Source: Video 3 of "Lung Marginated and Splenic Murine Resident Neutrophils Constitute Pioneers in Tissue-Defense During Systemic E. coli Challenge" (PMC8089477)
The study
The authors inject fluorescent, heat-inactivated E. coli particles into the bloodstream of female C57Bl/6J mice and use intravital microscopy, tissue slices and flow cytometry to follow how neutrophils in different organs respond during the first hour.

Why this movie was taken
It is lung intravital confocal microscopy (25x water objective) of a living mouse after the challenge, apparently about 60 min after injection (inferred from the linked figure; the file has no caption of its own). Neutrophils are labelled with injected anti-Ly6G-PE (red). E. coli signal is yellow; neutrophils carrying E. coli are called yellow and those without it red. Cyan is the vascular endothelium (anti-CD31). Single panel, 30 frames; the printed clock runs from 0:00:00 to 0:01:35, about 3.3 s per frame if evenly spaced. Scale bar 20 µm.

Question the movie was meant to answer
How do neutrophils with and without E. coli behave in the lung microvessels after the challenge, and do the two groups differ in movement?

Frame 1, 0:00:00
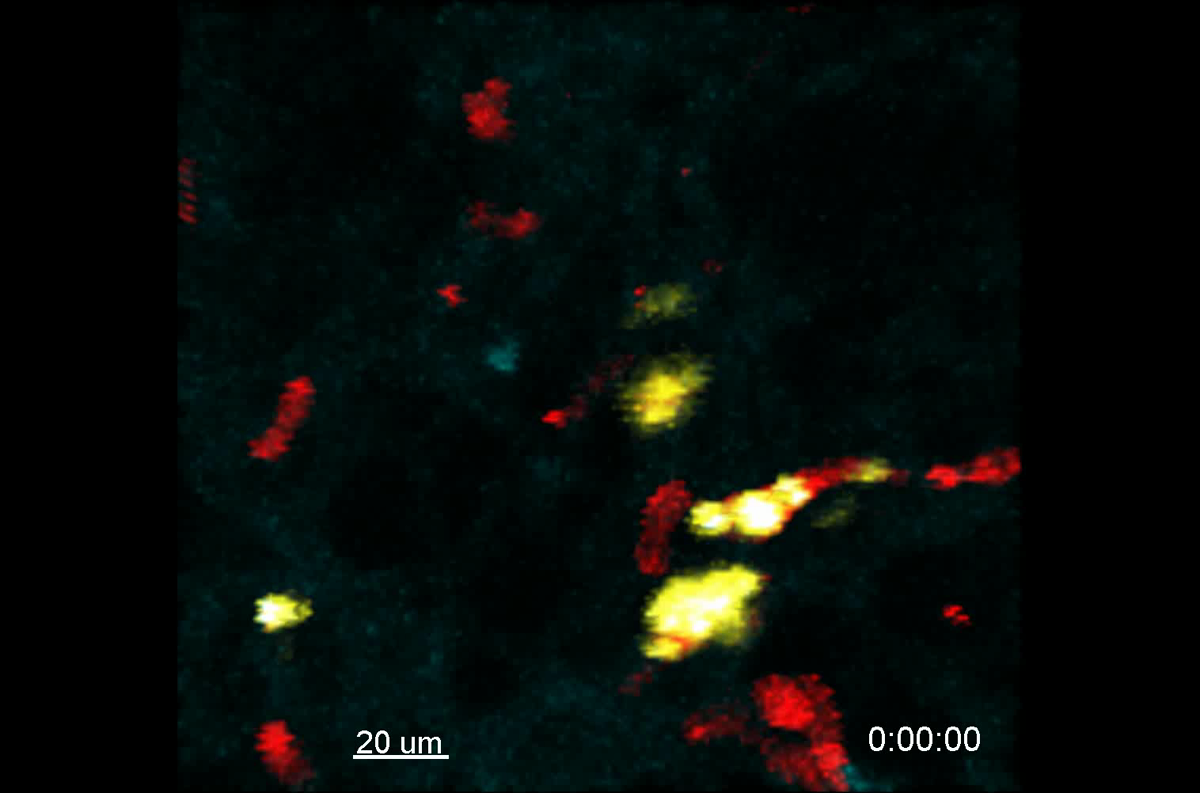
The lung's alveolar capillaries form a dense mesh around the airspaces, and many segments are narrower than a neutrophil. Neutrophils therefore squeeze through slowly even in health, forming a marginated pool. In other work, lung endothelium traps blood-borne E. coli within seconds and marginated neutrophils then migrate to the held bacteria (PMC7683517). This movie asks whether neutrophils carrying E. coli move differently from those without, apparently an hour after challenge.

At the start, the lung already holds both groups. Several Ly6G-labelled cells without visible E. coli are drawn into rods up to about 20 µm long, as expected of soft cells confined in capillaries, although crawling cells can look similar. Bacterial signal is concentrated in a few places: a Ly6G-positive string about 45 µm long carries several bright deposits, and is probably more than one neutrophil lined up in a vessel. Just beside it, a mass about 25 µm across, with only patches of Ly6G, is too large for one typical neutrophil; it may be a cluster, or include other phagocytes or free particles. Two dimmer deposits nearby show little Ly6G, and a compact deposit on the far side shows none, so their carriers are uncertain; the last could be endothelium-bound.

CD31 is too faint to trace vessel walls, so intravascular position is inferred; the dark gaps are probably airspaces. One frame cannot show who is moving, or separate engulfed from surface-bound bacteria.

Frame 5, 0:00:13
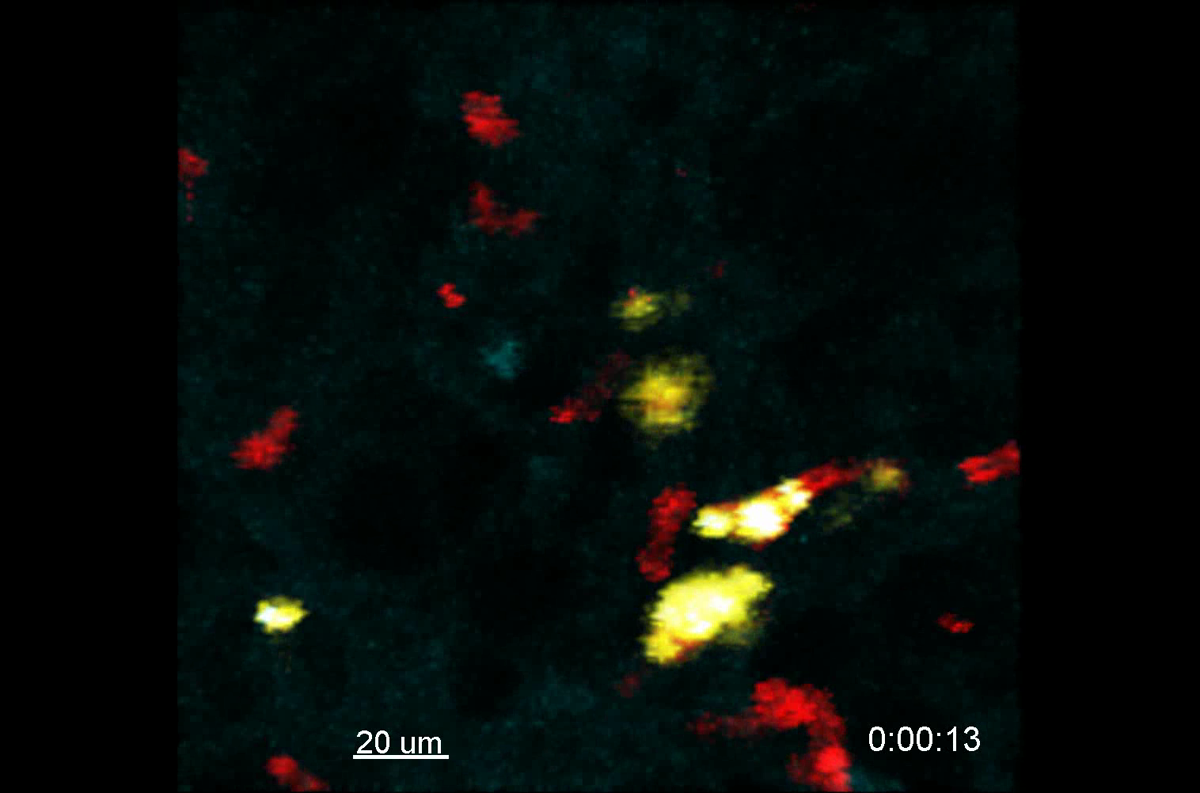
Over these 13 seconds, several neutrophils without visible E. coli travel, while most bacterial loads hold their places. The bacteria-free rod on the far side of the field moves about 5 µm along its long axis in small, steady steps, its front broadening and its tail drawing in. Beyond the compact deposit, another bacteria-free cell slides its rear about 7 µm toward the field edge, and the one beyond the string's tip also slides away by about 6 µm. These bursts, roughly 25–35 µm/min, are far slower than free flow but faster than the average of about 10 µm/min reported for lung neutrophils after airway LPS or E. coli particles (PMC7683517). Crawling by integrin grip and actin protrusion is plausible, but blood pressure may help push soft cells through tight capillaries.

The string's main body, the large mass and the compact deposit shift only about as much as the surrounding tissue, so they are probably adherent or wedged. The split is not clean: the E. coli deposit at the string's tip moves about 3 µm outward, the bacteria-free rod beside the string stays put, and a dim deposit with little Ly6G rearranges. So bacterial load cannot yet be called the cause of arrest.

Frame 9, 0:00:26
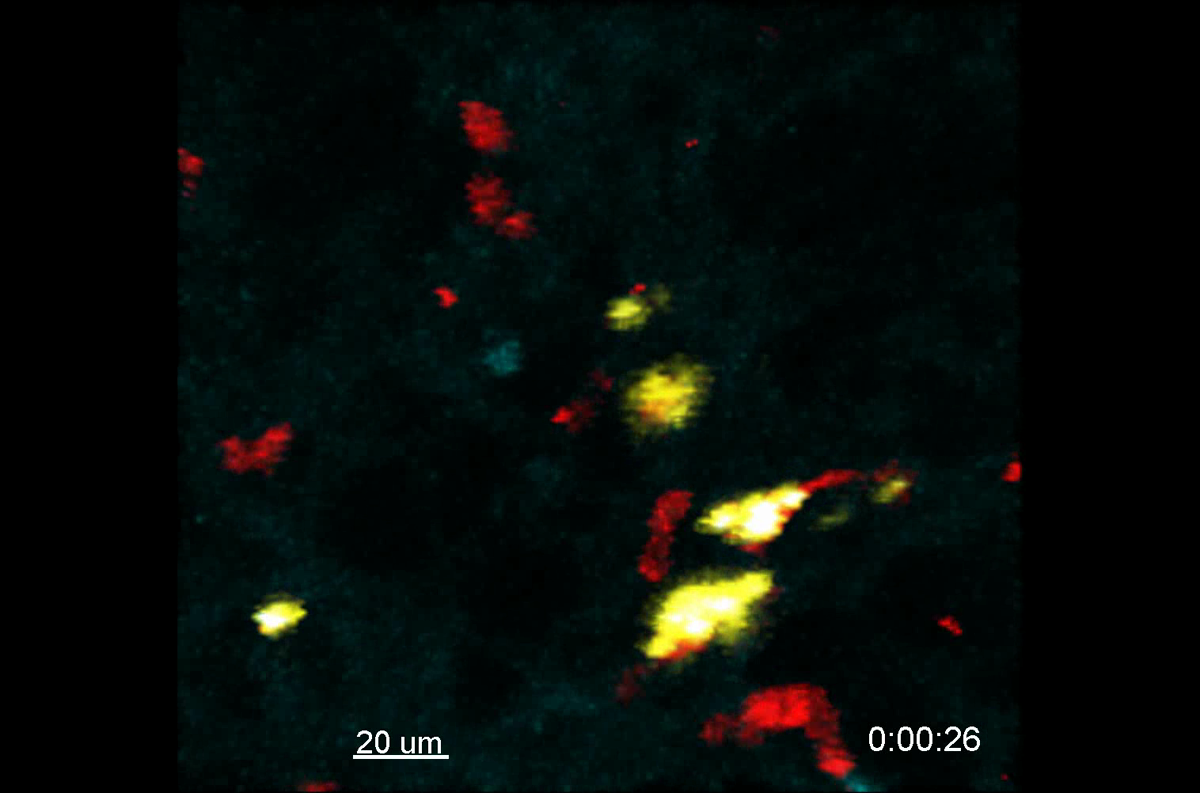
Neutrophils without visible E. coli are moving in more than one way, while the main bacterial loads remain anchored. The cell beyond the string's tip advances its rear about 9 µm within roughly 3 seconds, then stalls at the field edge. That hop is too fast for ordinary crawling, so blood pressure probably pushed it through a capillary segment until it caught again. By contrast, the far rod moves only about 3 µm over the whole interval, bending and broadening at its front, which still fits crawling. In the large Ly6G-positive group near the lower edge, one limb thins as material gathers around the bend, suggesting slow deformation through a curved vessel.

The string's Ly6G bridge thins and a gap opens before its tip, supporting more than one neutrophil in line. The tip, with its E. coli signal, shifts about 3 µm, so carrying bacteria does not impose complete arrest. The large mass and compact deposit stay fixed.

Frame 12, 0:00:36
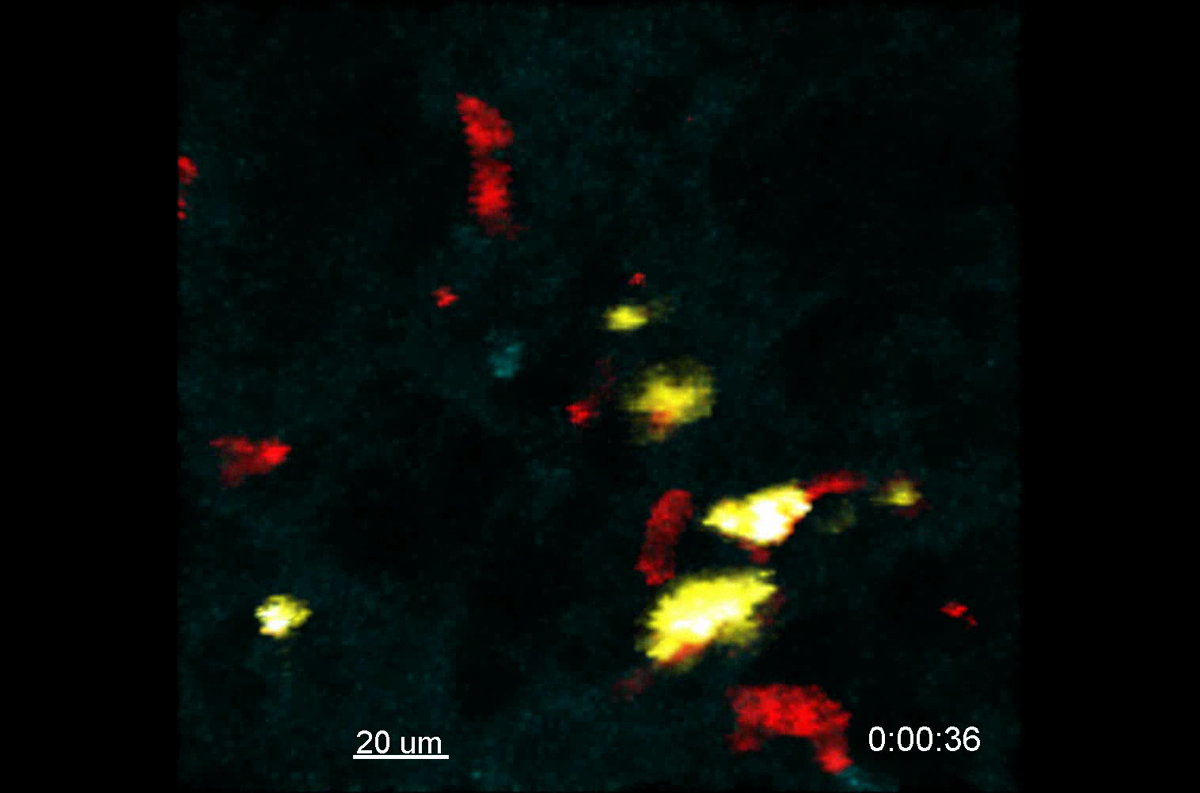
Neutrophils without visible E. coli keep reshaping and redistributing their mass, while the bacteria-rich carriers stay nearly in place. In the large Ly6G-positive group near the lower edge, the trailing limb draws in by about 5–6 µm and the mass bunches at the bend, but the opposite end stays fixed. That fits rear retraction against an anchored front, or a soft body packing into a capillary it cannot yet clear. The upper pair closes most of its gap as the second cell straightens and loses its side lobe, and the small cell beside the diffuse deposit draws its outer end in by about 3 µm. The cell that stalled at the field edge is gone by 0:33, probably moving on, though it could have left the focal plane; the bacteria-free cell beyond the compact deposit, which had been sliding toward the lower edge, has left by then too.

The large mass and compact deposit hold still, and the string and its tip shift only 1–2 µm, close to tissue jitter. The gap before the tip further supports separate cells in line. The bacteria-free rod beside the string also stays put, so narrow vessels or adhesion can hold a neutrophil without visible bacteria.

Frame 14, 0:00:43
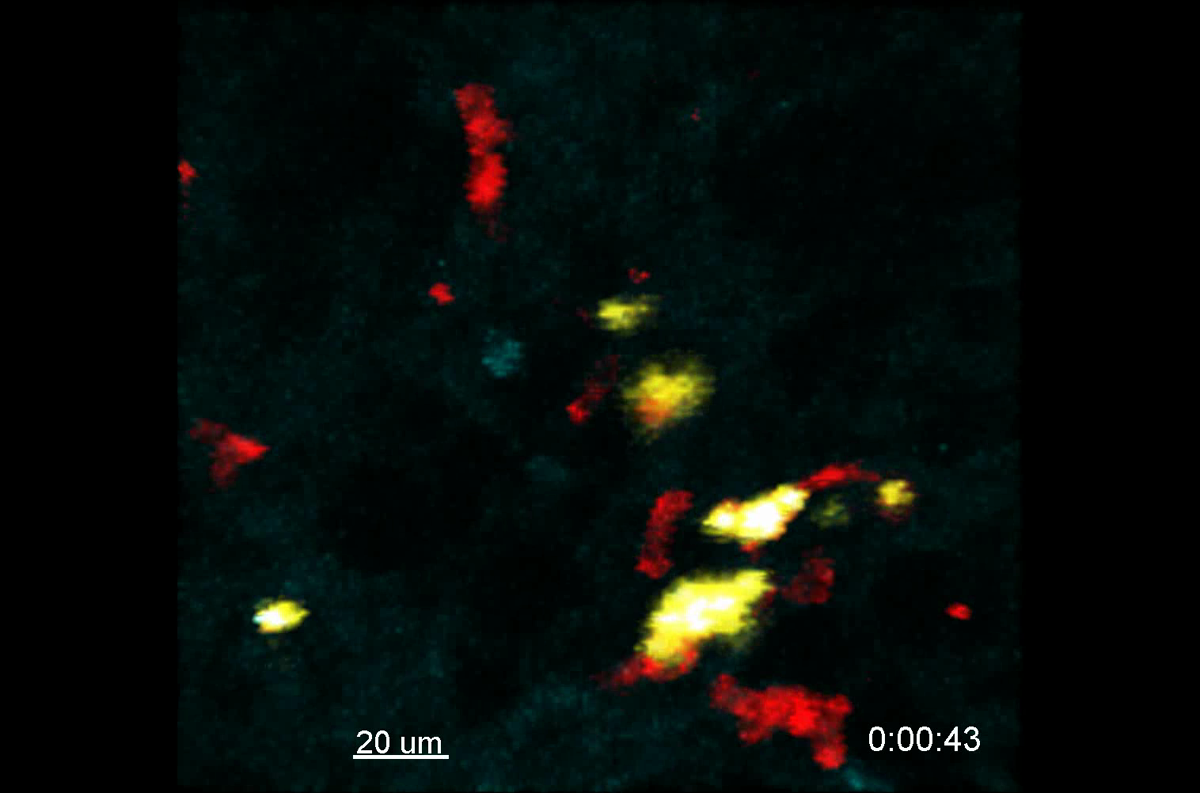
A neutrophil without visible E. coli arrives beside the large bacterial mass: a Ly6G-labelled body about 10 µm across lies there at 0:43, where none was seen about 3 seconds earlier. Capillary flow probably delivered it and it caught in a narrow segment, though it could have entered from another depth. Ly6G also brightens and lengthens along the mass's opposite edge, so neutrophil material may be gathering around this bacterial load.

The far rod speeds up, its rear travelling about 4 µm in 7 seconds (roughly 35 µm/min) with a forked front and narrow rear. A burst this fast could be crawling helped by flow, or a rear snapping forward after release, with the cell perhaps probing two branches. The group near the lower edge extends a limb about 4 µm toward the mass while a neighbouring limb withdraws; attraction is possible but unproven.

The bacteria-rich carriers still stay nearly in place. The string's Ly6G bridge lengthens until it nearly meets its tip, so the earlier gap is weaker evidence for separate cells than I suggested.

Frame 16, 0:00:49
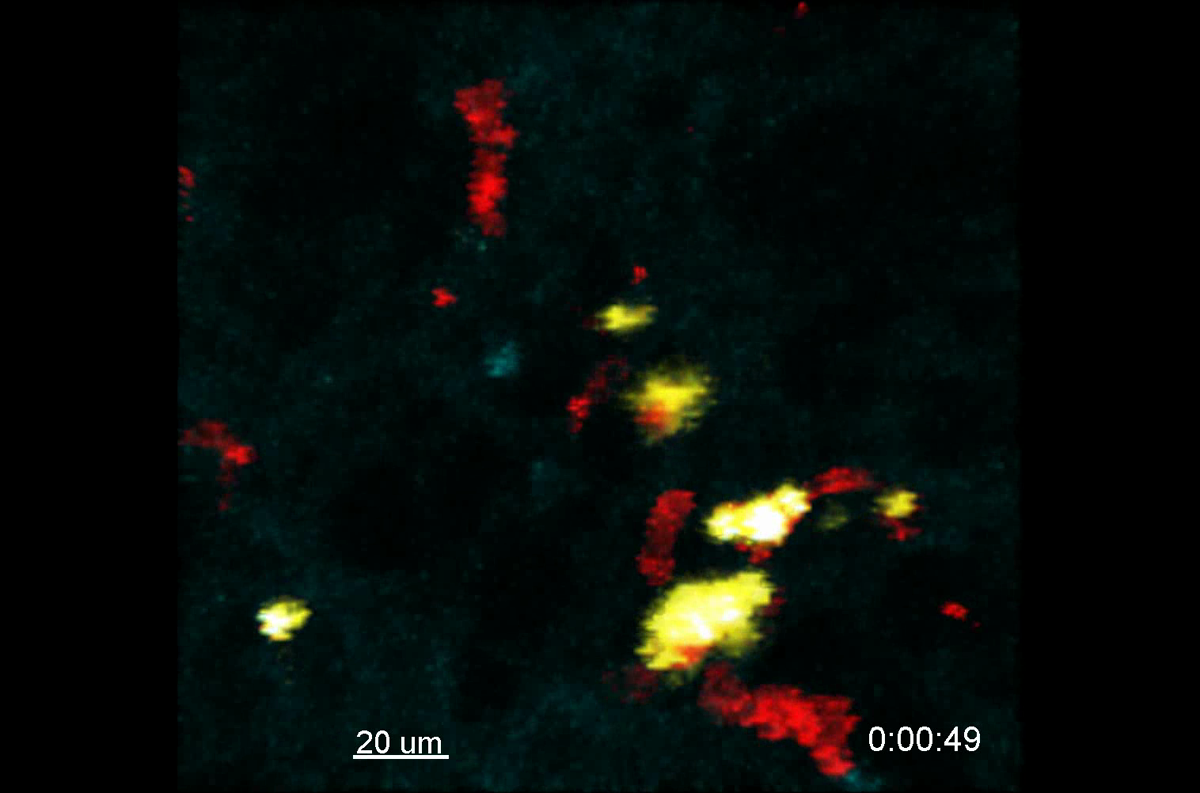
A neutrophil without visible E. coli is being carried past the bacterial load instead of lodging there. The Ly6G-labelled body that appeared beside the large mass hops about 9 µm by 0:46, to lie against the string's underside, and is gone by 0:49. That is near 180 µm/min, too fast for crawling, so flow probably pushed it from one brief holdup to the next before it left the field or focal plane. My suggestion that it had caught there was premature.

Meanwhile an E. coli-bearing neutrophil begins to reach out: a Ly6G-positive knob emerges about 5 µm beyond the deposit at the string's tip, while the deposit itself shifts 1–2 µm the same way. This is probably a leading edge extending ahead of its bacterial cargo, although a second cell behind the deposit could look similar.

The far rod's narrow rear advances about 3–4 µm, while one arm of its front reaches the field edge and the other thins, as if the cell were committing to one branch.

Ly6G fades along the mass's lower edge, weakening the idea of neutrophils gathering there, although the neighbouring group's limb extends about 3 µm further and nearly touches the mass. The other main bacterial loads stay anchored.

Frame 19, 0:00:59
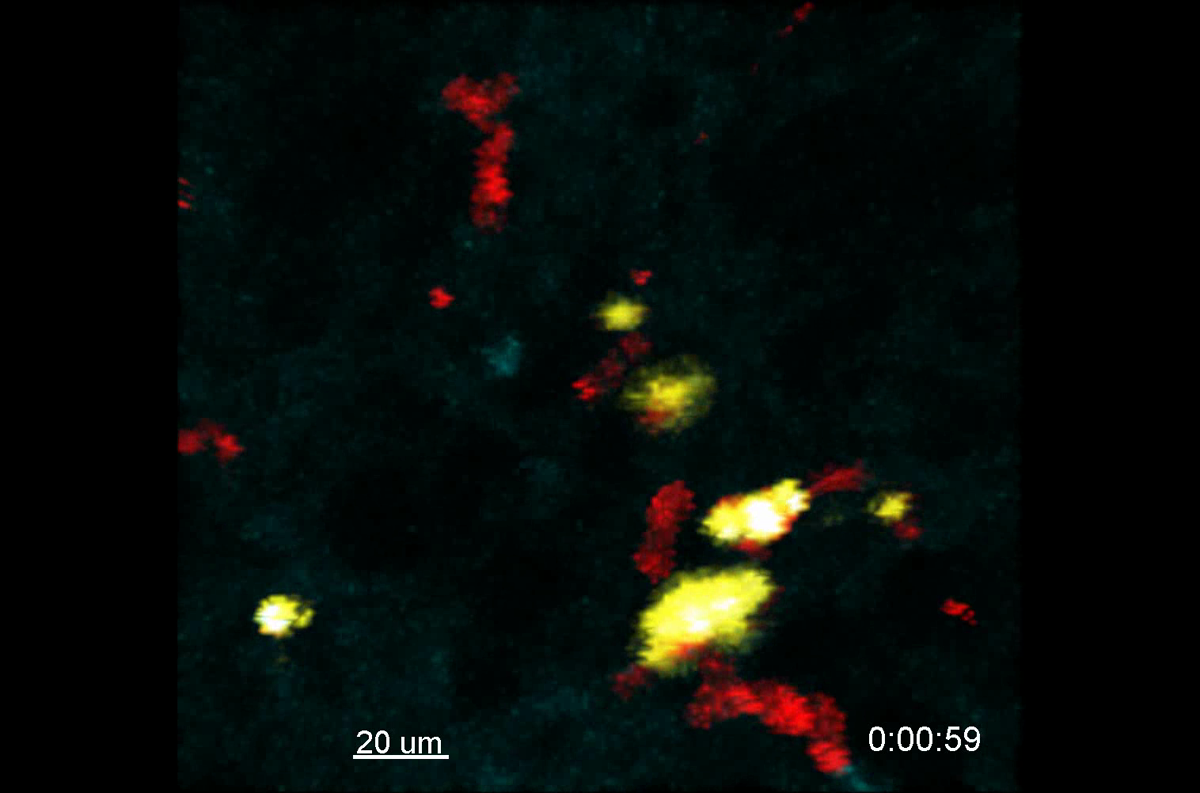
Neutrophils without visible E. coli keep exploring the capillary mesh in slow steps, with no flow-driven hop this time. The small cell beside the diffuse deposit advances about 5–6 µm into the space between the two dim deposits, its front extending and its tail following over successive frames. At roughly 35 µm/min this is a quick burst for crawling, so flow may assist; attraction to bacteria is possible, but the vessel could simply lead there.

In the upper pair, the outer cell draws mass forward and spreads into two lobes over a narrow neck, probably at a capillary branch. The far rod loses its thin side arm as its rear advances about 2 µm, supporting its commitment to the other branch.

The group near the lower edge bulges toward the mass, and its limb now meets the mass's lower edge in projection, which does not prove contact. The large mass, compact deposit and string body stay anchored, but the string's tip does not: its deposit and the Ly6G knob beyond it each advance about 2 µm along a curve away from the bridge, while the bridge pulls back about 2 µm. That favours a separate, E. coli-bearing neutrophil creeping away. The bacteria-free rod beside the string stays put, so the two groups overlap in both directions.

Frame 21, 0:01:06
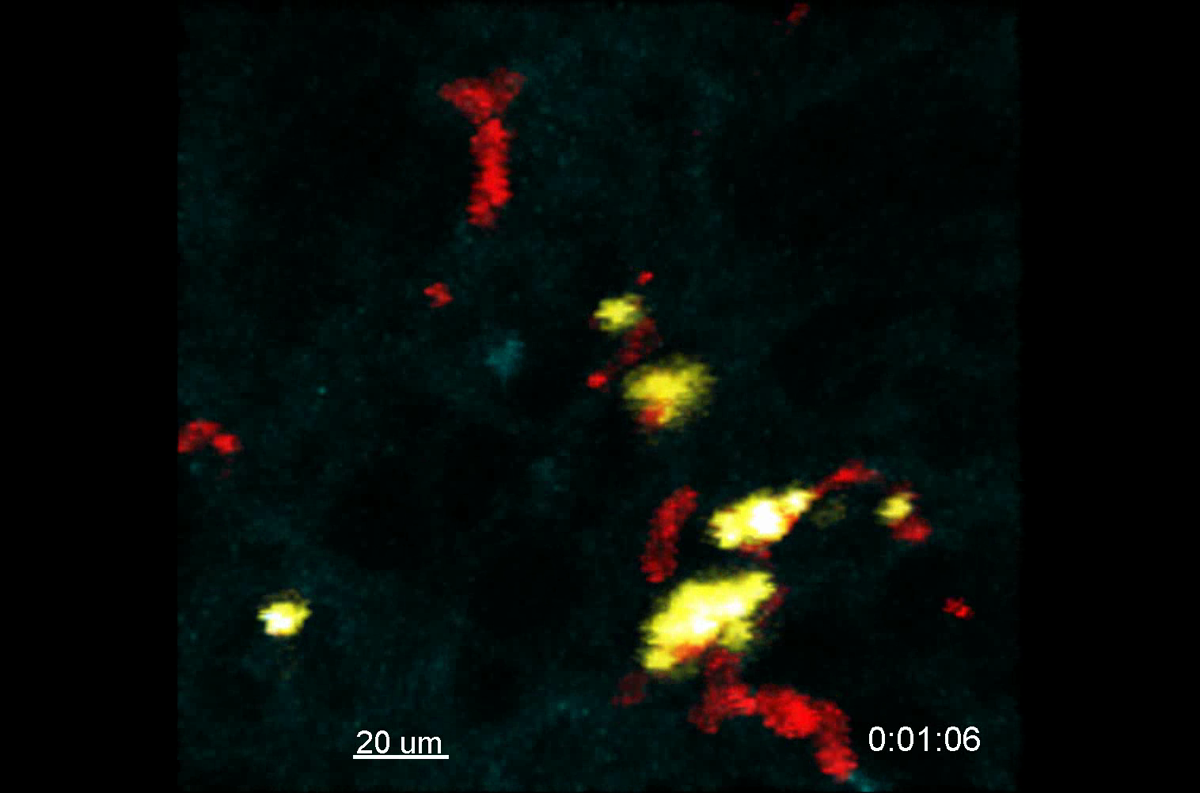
The small neutrophil between the two dim bacterial deposits keeps advancing, with its front and tail each moving about 3–4 µm in 7 seconds (roughly 30–35 µm/min). The tail narrows to a knob on a thin neck, as expected if the front pulls ahead while the rear is still releasing its grip or squeezing through. It passes between the deposits without visibly picking up bacteria, so the vessel's path explains its course as well as attraction does.

An E. coli-bearing neutrophil is also active. Beyond the deposit at the string's tip, the Ly6G-positive knob swells to more than twice its former area and its far edge advances by nearly 2 µm. Cell body is probably flowing forward past the bacterial cargo, though tilting into the focal plane could add to the growth.

Not every bacteria-free neutrophil is travelling: the visible part of the far rod pauses, and the rod beside the string moves only with the tissue. The group near the lower edge narrows between its limb-bearing part and its other end, so it is probably two cells in line. Its limb fits a notch in the large mass's edge, without proving contact or uptake. The mass, compact deposit and string body hold their places.

